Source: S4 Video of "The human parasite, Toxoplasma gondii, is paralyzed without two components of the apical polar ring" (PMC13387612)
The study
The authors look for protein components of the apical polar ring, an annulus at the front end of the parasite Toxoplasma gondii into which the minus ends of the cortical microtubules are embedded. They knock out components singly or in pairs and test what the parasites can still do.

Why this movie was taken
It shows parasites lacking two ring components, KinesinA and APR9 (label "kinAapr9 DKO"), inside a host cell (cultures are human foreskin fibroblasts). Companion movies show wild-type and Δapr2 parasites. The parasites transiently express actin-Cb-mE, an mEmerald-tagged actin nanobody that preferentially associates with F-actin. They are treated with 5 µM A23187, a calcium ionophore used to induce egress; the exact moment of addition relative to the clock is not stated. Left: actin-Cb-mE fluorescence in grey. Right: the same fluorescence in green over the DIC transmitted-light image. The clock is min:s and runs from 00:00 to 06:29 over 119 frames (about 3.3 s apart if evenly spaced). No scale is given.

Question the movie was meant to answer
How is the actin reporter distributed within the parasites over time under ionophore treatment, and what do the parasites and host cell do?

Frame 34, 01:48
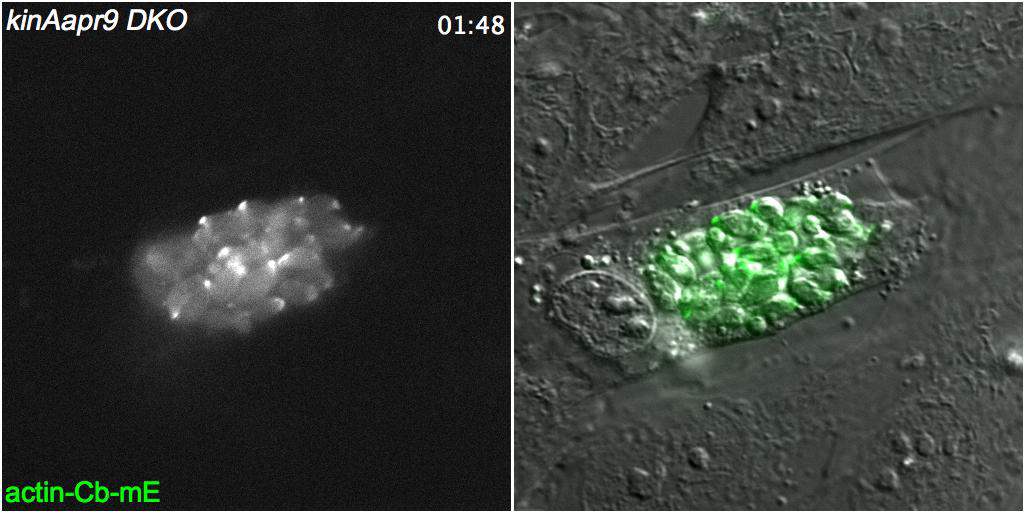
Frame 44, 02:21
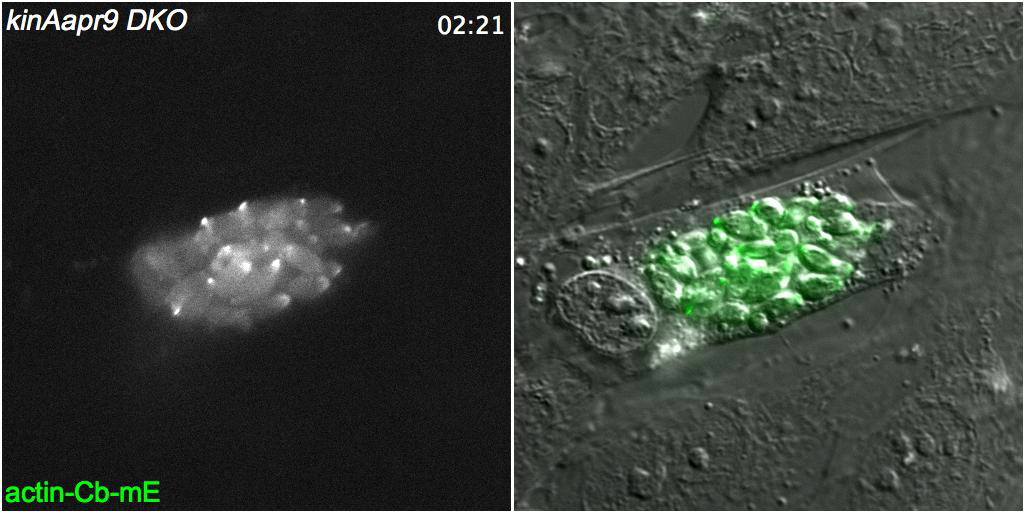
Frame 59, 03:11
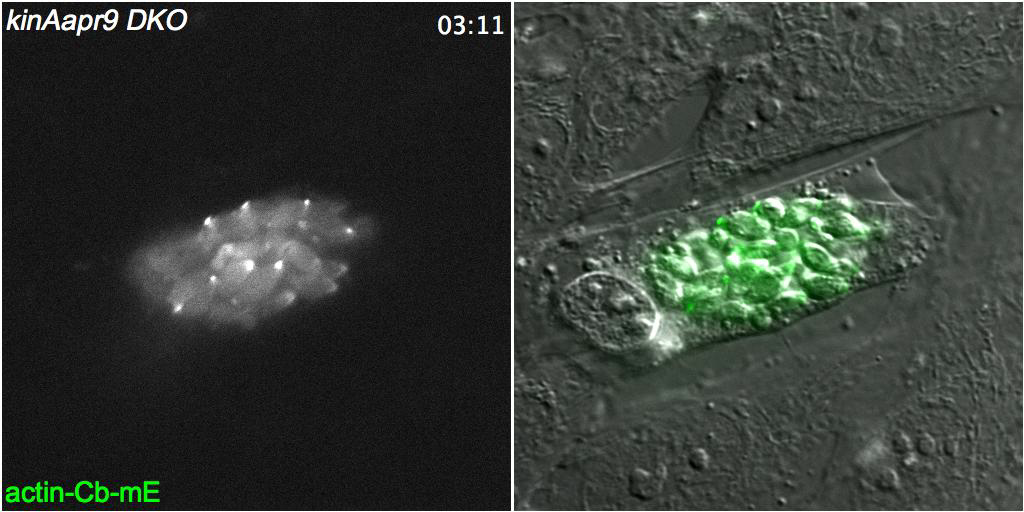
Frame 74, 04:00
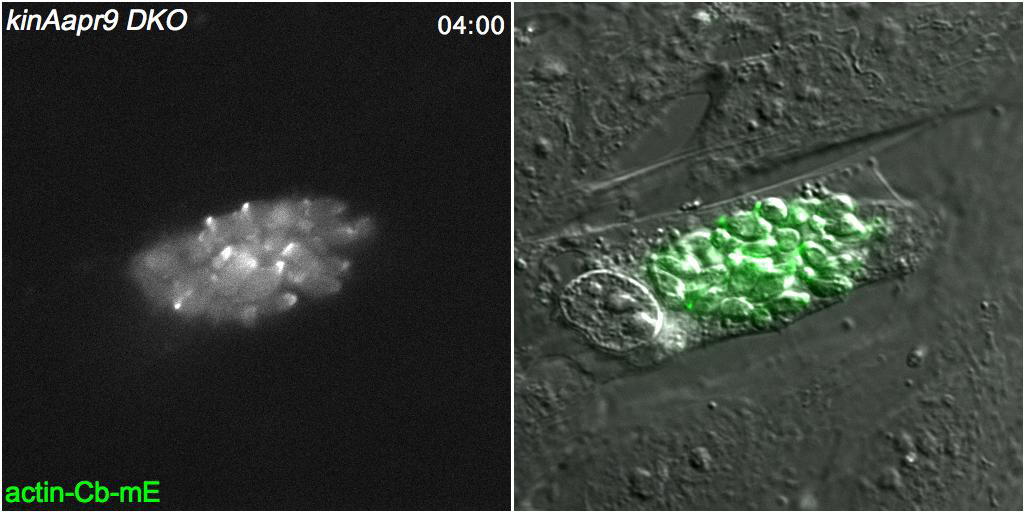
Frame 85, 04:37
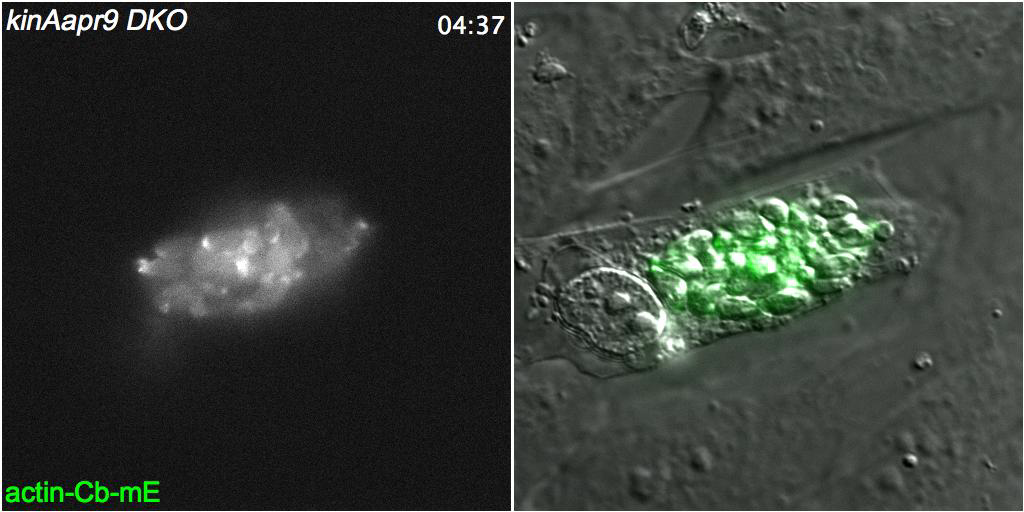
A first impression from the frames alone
A reporter-bearing body repeatedly protrudes and pivots from nearly the same base without leaving. Seen: a hazy body extends at 01:48-02:05, swings toward the nucleus and fades by 02:15. It reappears briefly at 02:28, then protrudes, narrows and swings the same way at 05:53-06:29. A faint actin-Cb-mE glow rises and moves with it. Inference: one parasite may have breached the host but remain held at its base, able to flex or twirl but not translocate. That would separate residual motility from productive gliding and suggest an adhesion or force-coupling defect. A host bleb filled with leaked reporter remains possible.

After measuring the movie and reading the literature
One parasite pokes out, sweeps, never escapes
In one nearly motionless group of mutant Toxoplasma, a glowing body, most likely a single parasite, poked out of the ruptured host cell from about the same spot in three episodes and swung sideways without leaving during the six-minute movie.

Toxoplasma parasites normally burst out of a host cell within about a minute of ionophore treatment. Parasites lacking KinesinA and APR9 open the host cell but mostly stay put. The first reader saw a glowing body poke out between host nucleus and vacuole and swing.

What cannot be tested here comes first: no surface marker, host-membrane dye, z-stack or actin inhibitor is available. What the body is, whether it is tethered, and what drives it are therefore inference.

The observation itself holds, for one site in one vacuole. A refractile body extends over the host edge in three episodes: frames 34-41, 44-49 and 107-119. Actin-reporter glow goes with it. At frame 40 it drops on one side and rises on the other within 3.3 s, while a control box stays flat. Body and glow positions agree, r = 0.92 over 20 chosen frames. Two of three episodes sweep right to left; the middle one goes back and forth. Onsets do not match focus steps. Between episodes the base keeps moving, two to three times more than the vacuole.

Some measurements are weaker. Tip brightness rises over a haze that is already 11-12 grey levels, and the last frame barely exceeds it. Glow in the last episode is about a fifth of that in the first. Simple box correlations between channels had mixed sign. Body size could not be measured.

The best reading is a single parasite, partly out of the opened host and held at its rear, still twisting. A host bleb with leaked reporter, or a passively rocked parasite, is less likely but not excluded. The same parasite in all episodes is likely, not shown.

The only other double-knockout vacuole, in S1, has one parasite that shifts, leaves focus and wavers, with small measured displacement. Clear sweeping is thus in one of two mutant vacuoles. Wild-type and apr2-knockout parasites disperse.

The paper reports sporadic movement in a small minority, one or two parasites per vacuole in the response to reviewers. Fig 5B plots first egress without dispersal, and Fig 6C at 06:09 contains the body, unlabelled. Parasites lacking Pcr2, from an earlier paper using the same assay, vacillate several times before leaving. Only the sideways pivot in this genotype, seen once, is left as new. Reduced MIC2 secretion is compatible with an adhesion defect, but nothing here tests it.

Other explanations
1) Host bleb or membrane flap with leaked reporter, 0.10. For: permeabilised, blebbing host; no resolved parasite outline. Against: fast side switching, and glow that stays compact for minutes (leaked protein should diffuse: inference). 2) Passive parasite or debris rocked by flow, 0.08. For: debris drifts at lower right. Against: nucleus and neighbouring areas nearly still. 3) Focus, stage or splice artefact, 0.02: onsets do not match focus steps and control boxes are flat. 4) More than one parasite taking turns, about 0.25, within the main explanation; base motion never stops, but identity cannot be followed through it.

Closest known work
Nearest: PMC9436145 (Pcr2, opened), same ionophore egress assay: delta-pcr2 parasites 'escape after vacillating multiple times before leaving the lysed vacuole', with sudden forward movement, pauses or backward sliding. Same: repeated unproductive attempts at exit. Differs: there spasmodic movement is the general phenotype and some escape; here one body, sideways sweep, no escape within the movie. What is left as new: only the sideways pivot from one site in this genotype, n = 1. Source PMC13387612 (opened): sporadic movement reported, pivot not described. PMC3164638 (AKMT, opened): largely non-motile after permeabilisation; proposes sporadic motor engagement. PMC5473411 (MIC2 KO, opened): weaker attachment, delayed egress, twirling retained. PMC12671742 (RNG2, opened): host lysed, parasites stay clustered. PMC4711953 (MyoH, opened): cites stationary twirling as a normal motion. PMC5242020 (opened): actomyosin mutants blocked in egress, attach poorly, some still move.

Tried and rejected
Drift, focus steps and duplicated frames as causes: rejected. Fixed rotation sense: 2 of 3 episodes go right to left, 1 goes back and forth, and 3.3 s sampling can alias twirling, so no handedness is claimed. DIC thresholding for body size merged with the bright base and was discarded, so body length is not measured. S1 blob centroid was saturated and shows only small shifts, which counts against a strong repeat. Box-wise correlations had mixed sign; absolute DIC change centroids were then used, a choice made after seeing the first result.

